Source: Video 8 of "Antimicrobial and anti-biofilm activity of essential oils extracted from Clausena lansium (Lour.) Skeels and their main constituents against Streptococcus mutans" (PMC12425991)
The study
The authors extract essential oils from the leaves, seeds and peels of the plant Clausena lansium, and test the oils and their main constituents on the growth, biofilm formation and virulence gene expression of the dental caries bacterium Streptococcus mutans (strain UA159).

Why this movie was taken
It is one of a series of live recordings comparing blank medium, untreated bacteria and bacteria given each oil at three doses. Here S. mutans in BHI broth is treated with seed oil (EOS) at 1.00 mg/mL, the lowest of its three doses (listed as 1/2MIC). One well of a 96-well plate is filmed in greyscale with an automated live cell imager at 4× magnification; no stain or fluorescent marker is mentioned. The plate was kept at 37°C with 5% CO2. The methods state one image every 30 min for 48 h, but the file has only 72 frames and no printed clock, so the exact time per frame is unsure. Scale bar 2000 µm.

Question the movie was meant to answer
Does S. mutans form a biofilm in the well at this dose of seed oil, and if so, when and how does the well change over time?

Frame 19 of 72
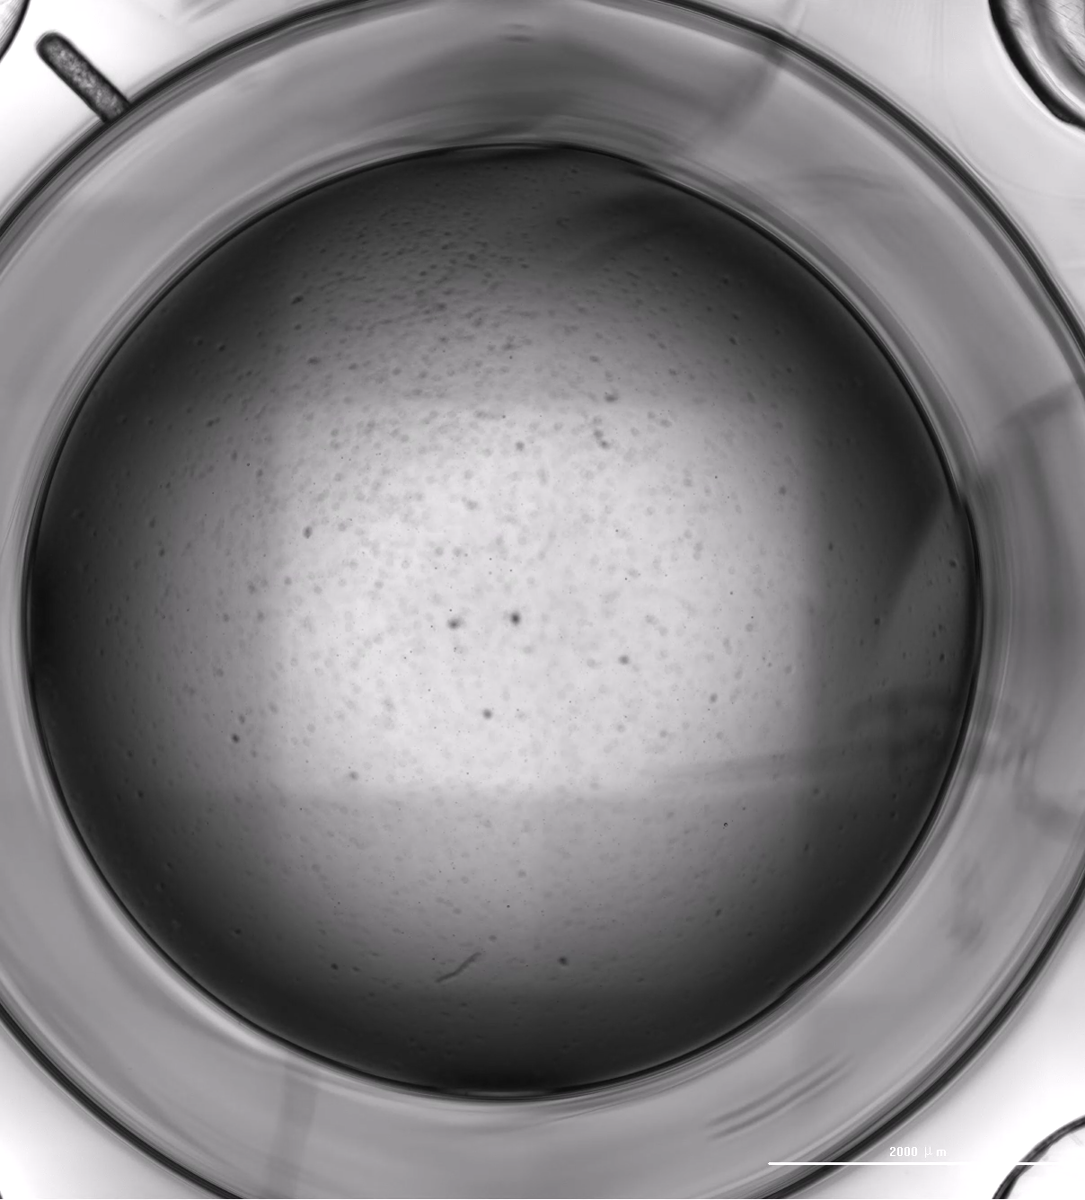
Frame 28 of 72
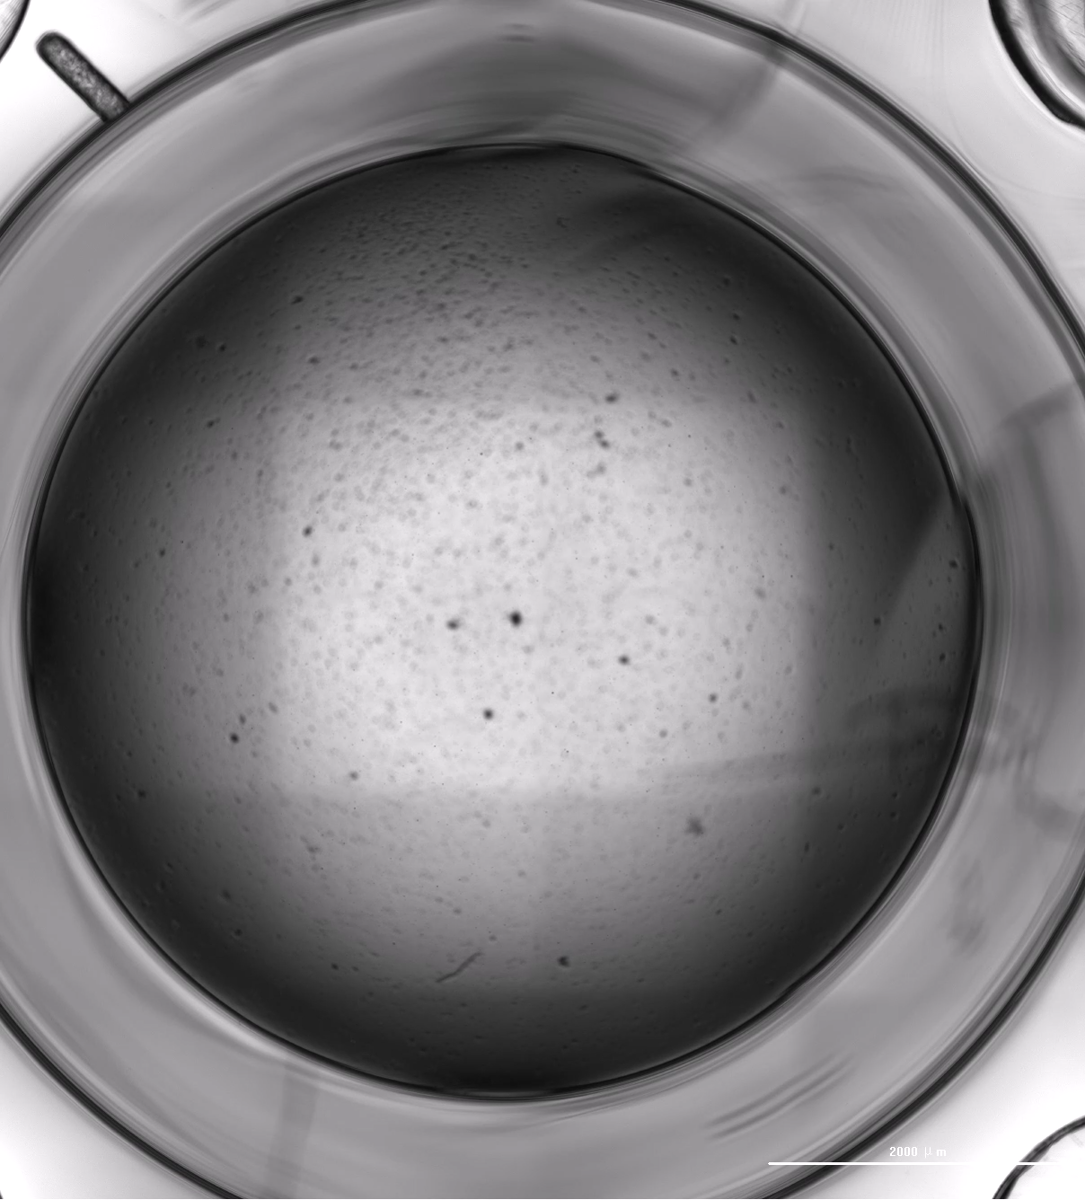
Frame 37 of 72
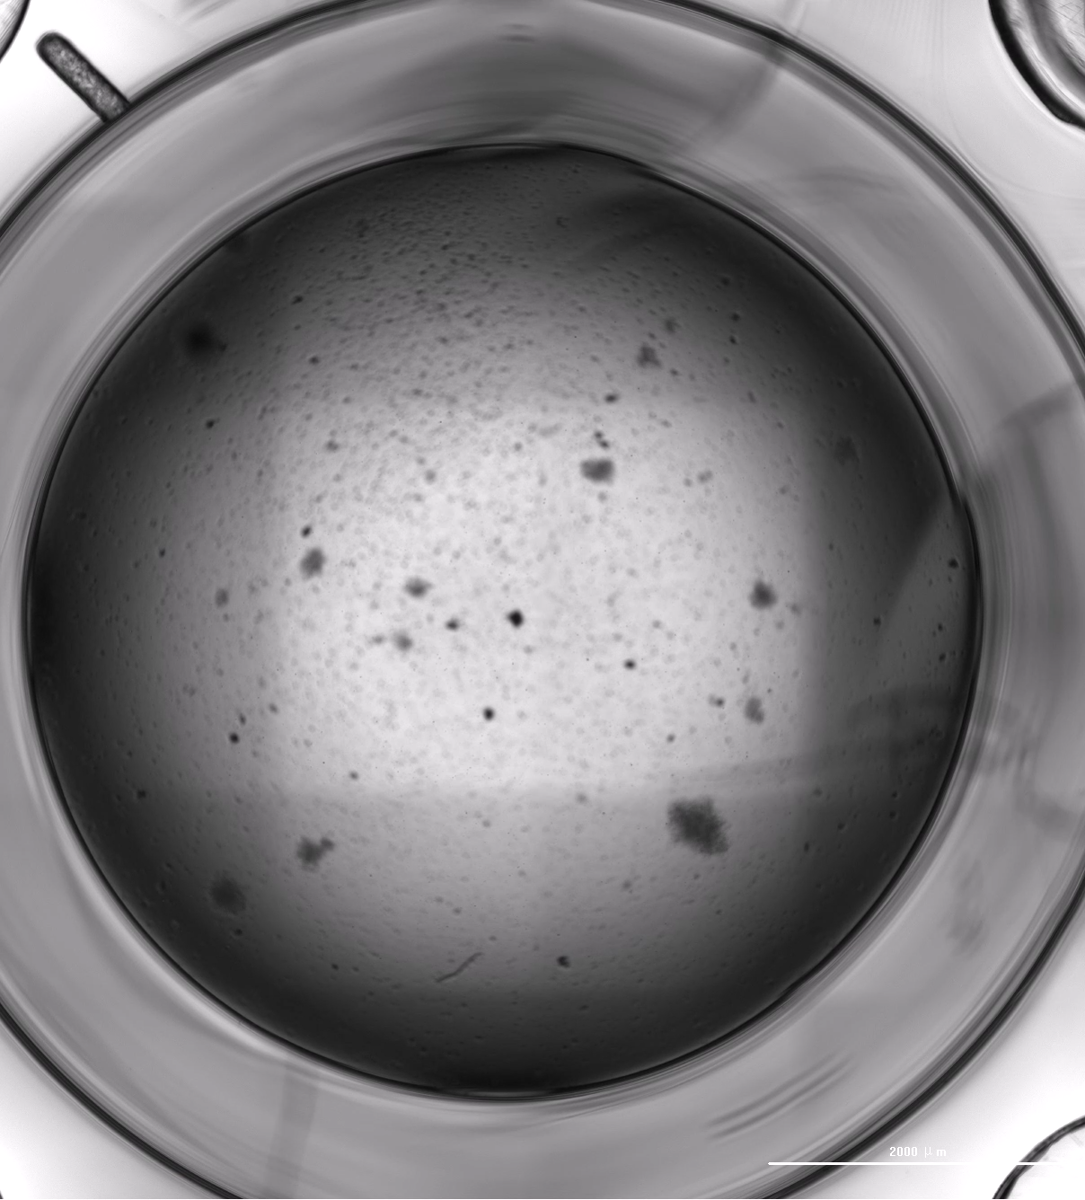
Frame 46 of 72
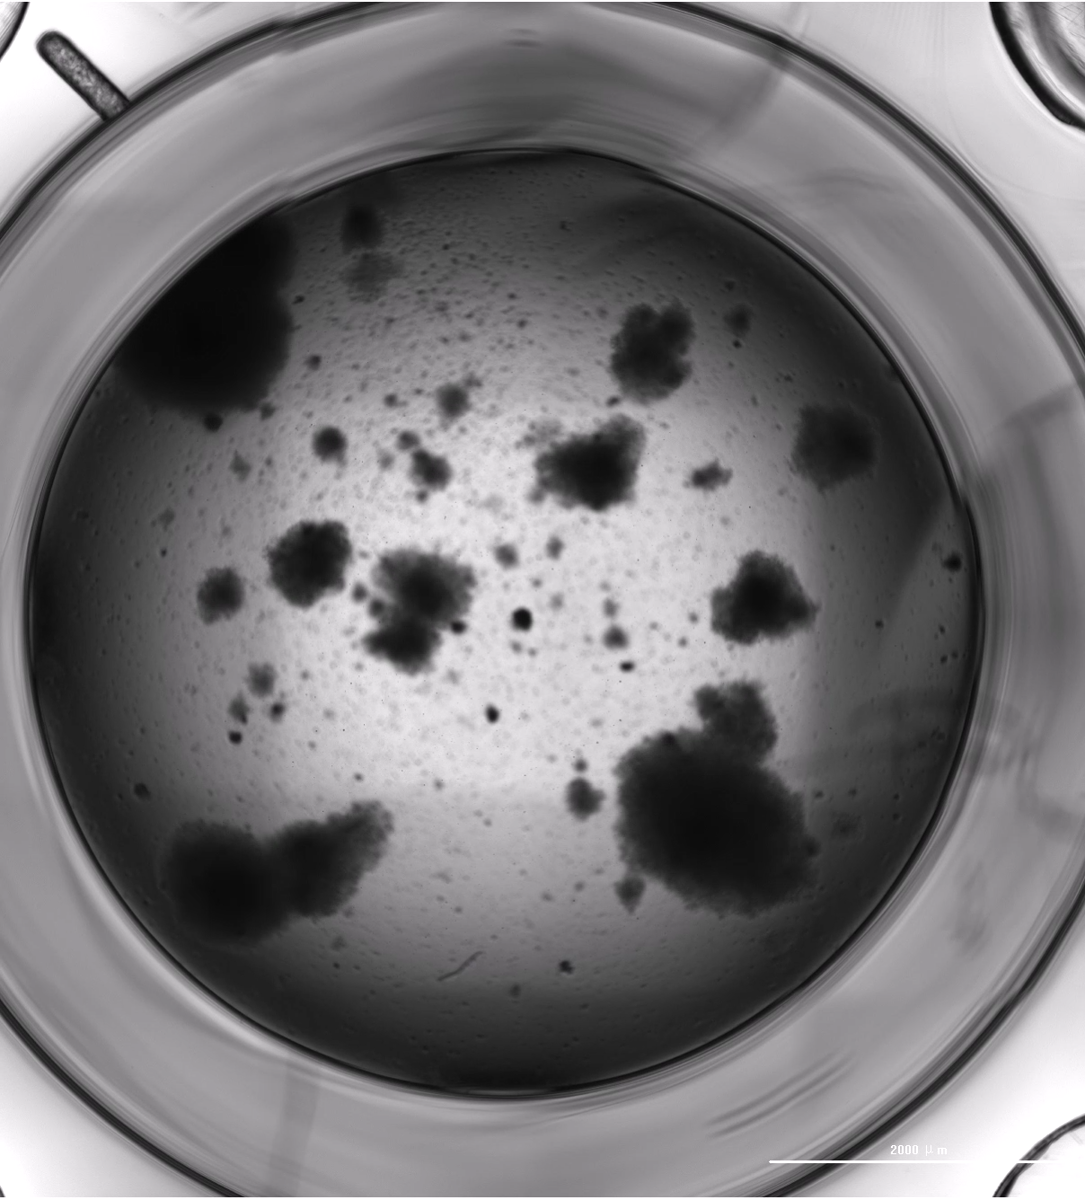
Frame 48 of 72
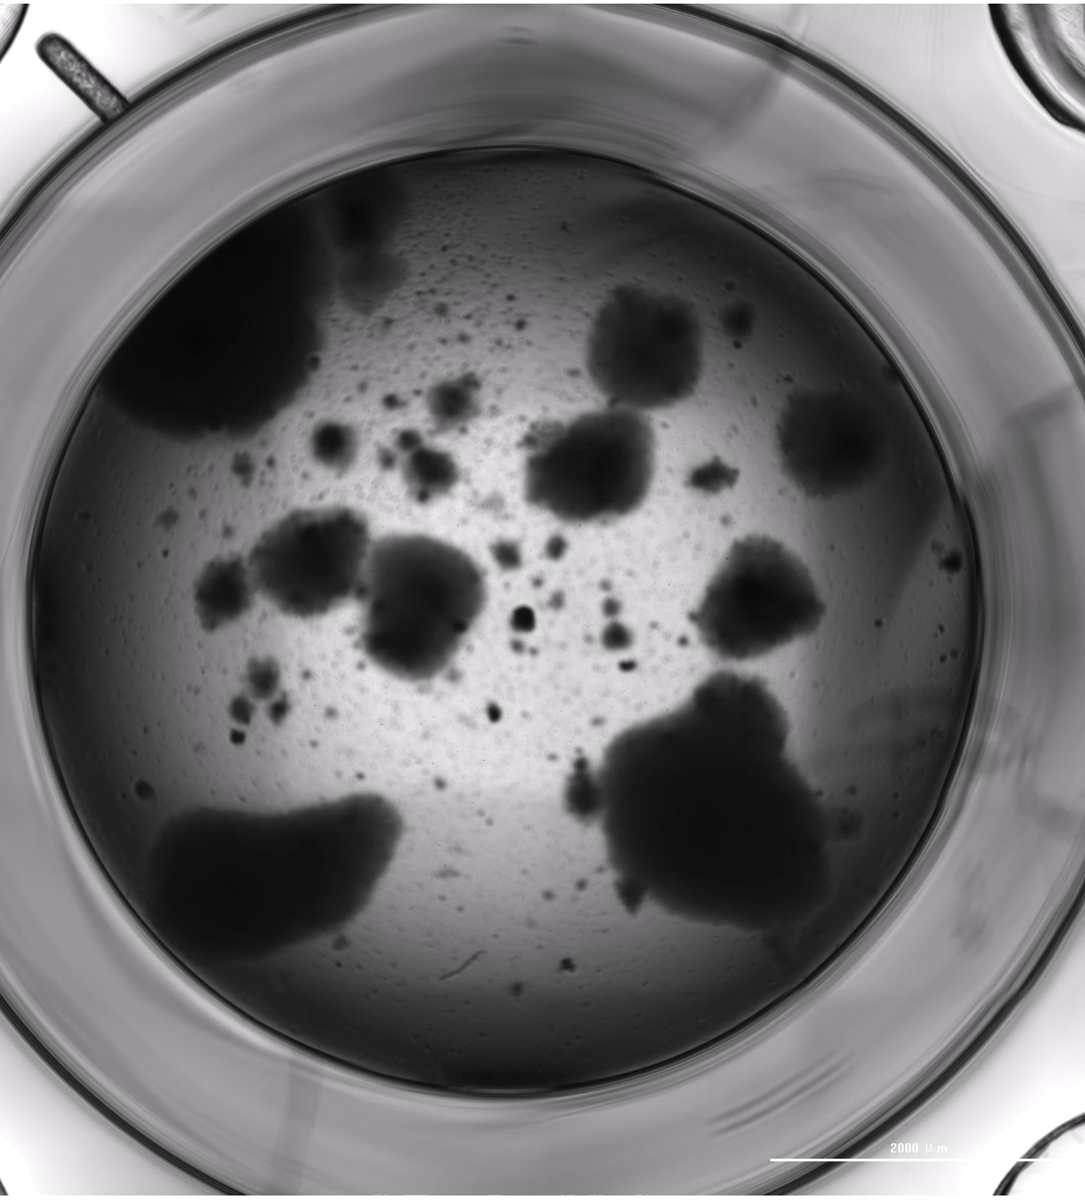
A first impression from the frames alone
A few founders grow fast while the rest of the well stays clear. The first patch is faint near frame 22, about ten are clear by frame 33, and each enlarges in place while the broth between remains clear. Quick growth of the founders beside almost no visible growth elsewhere suggests an all-or-none outcome for cells rather than uniform slowing. Rare tolerant or oil-sheltered survivors, late recovery after oil loss, or clumps protecting their inner cells could each explain it. Optical density of the whole well would hide this pattern as a long lag.

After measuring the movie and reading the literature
Few scattered patches restart growth under seed oil
In one filmed well of broth with half the inhibitory dose of a plant seed oil, tooth-decay bacteria did not cloud the liquid evenly: scattered spots started to darken one after another, from one to about forty, while the liquid between them stayed clear for a long time.

What is not tested comes first: no inoculum series, viable counts, re-tested founders or sealed wells are available, so why only some sites grow is open.

What is seen is firm. In the one well at 1 mg/mL seed oil, a first loose patch appears near frame 22 below and right of centre and enlarges in place. In the central area, where the blank well gives none, sites number 4 at frame 29, 13 at 33 and 39 at 45. Counts shift with threshold, 12-24 at frame 33, but the rise does not. Gaps keep their brightness within about 1% until frame 44 and then darken quickly, with the caution that the gap mask was picked for clear pixels. 'About a dozen' is a snapshot of a growing number.

Delayed discrete patches appear in 3 of 3 other oil-treated movies opened and in neither control. At the higher seed-oil dose they come near frame 58; at the lowest peel-oil dose a wide mask counts 304 by frame 24.

All-or-none is only partly right. Sixteen of 25 measured sites double their absorbance in 1.9-3.1 frames, about half the untreated speed; that is too mild to explain the clear gaps. But 9 of 25 are slow, doubling in 5.6-9.6 frames, and their identity is unknown. Pale grain elsewhere slowly gains contrast while the blank stays flat, so cells outside patches may grow a little and stop.

Few cells able to grow, with scattered starts, is the best reading at about even odds. Oil loss could bring in late sites. Shelter by clumps or droplets remains possible: fast sites lie on darker places than chance, 7 of 30 on very dark ones, although 14 of 30 start on unremarkable ground. A slight excess of late sites near earlier patches allows minor local seeding.

The paper's text reports delay and dose dependence; its Figure 2 shows the patches without counting them. The principle is known: below the MIC, colony fate is stochastic (PMC5847335) and growth in droplets can be binary (PMC7039976); lag and death vary between cells (PMC7431077; PMC9065960). What remains new is the setting, and a caution (inference) that optical density of the whole well could read this pattern as one long lag.

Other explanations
1. Oil loss or breakdown with late recovery (about 0.25; may act together with the best reading). For: recruitment keeps rising; oil is volatile (established knowledge); later sites grow no slower (rank correlation of onset and area growth rate +0.62, a check, partly a threshold effect). Against: uniform recovery should cloud the gaps, flat to frame 44. Untested.
2. Clumps or oil drops shelter founders (about 0.2). For: fast sites start on darker places than chance (about 0.34, 7 of 30 on very dark spots), and this bias survives removal of the misplaced compact speck. Against: 14 of 30 start on unremarkable ground; compact specks, the plainest marks, are the slow ones. Clumps below resolution cannot be excluded.
3. Seeding from early patches (minor). For: late sites slightly nearer to patches than chance (mean percentile 0.43, p 0.04, n 52). Those 52 were found with the wide mask and sites within 10 px were left out, so the test is weak.
4. Many living, non-dividing cells in clear broth: not testable from brightness. Large suspended growth before frame 44 is unlikely.
5. Resistant mutants (under 0.05): many sites and dose dependence make it unlikely; not tested.
6. Focus, lighting or rim artefact: rejected for the central count (0 in blank), but part of the wide count may be rim error.

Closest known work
Nearest: PMC5847335 (opened): E. coli below the MIC of bactericidal antibiotics; single-cell colony fate is stochastic, colony-forming fraction falls gradually with dose, growth rate of live cells changes little, and re-plating excludes heritable resistance. Same: only some founders succeed below the MIC. Differs: antibiotics, species, single-cell proof.
PMC7039976 (opened): E. coli with cefotaxime in droplets; growth is binary and colony density holds as the positive fraction falls.
PMC7431077 (opened): single resistant P. aeruginosa cells rarely establish far below MIC; death and longer lag.
PMC9065960 (opened): E. coli establishment drops well below MIC in liquid and on agar.
PMC4226228 (abstract only): MIC differs between 20 h and 48 h readings. PMC10526169 (abstract only): tea tree oil against persisters.
Left as new: only the setting, discrete staggered patches of S. mutans under an essential oil in broth. No search hit described it, from titles and abstracts.

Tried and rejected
Wide-mask counts (false rim sites in the blank). Area growth alone (threshold-dependent), replaced by integrated absorbance. The earlier idea that the dark-place bias came from compact specks: wrong, it remains without the misplaced one. Satellite seeding: weak. Single-cell tracking: not possible at 4x. The 304 sites in Video 11 come from the wide mask and were not recounted centrally.

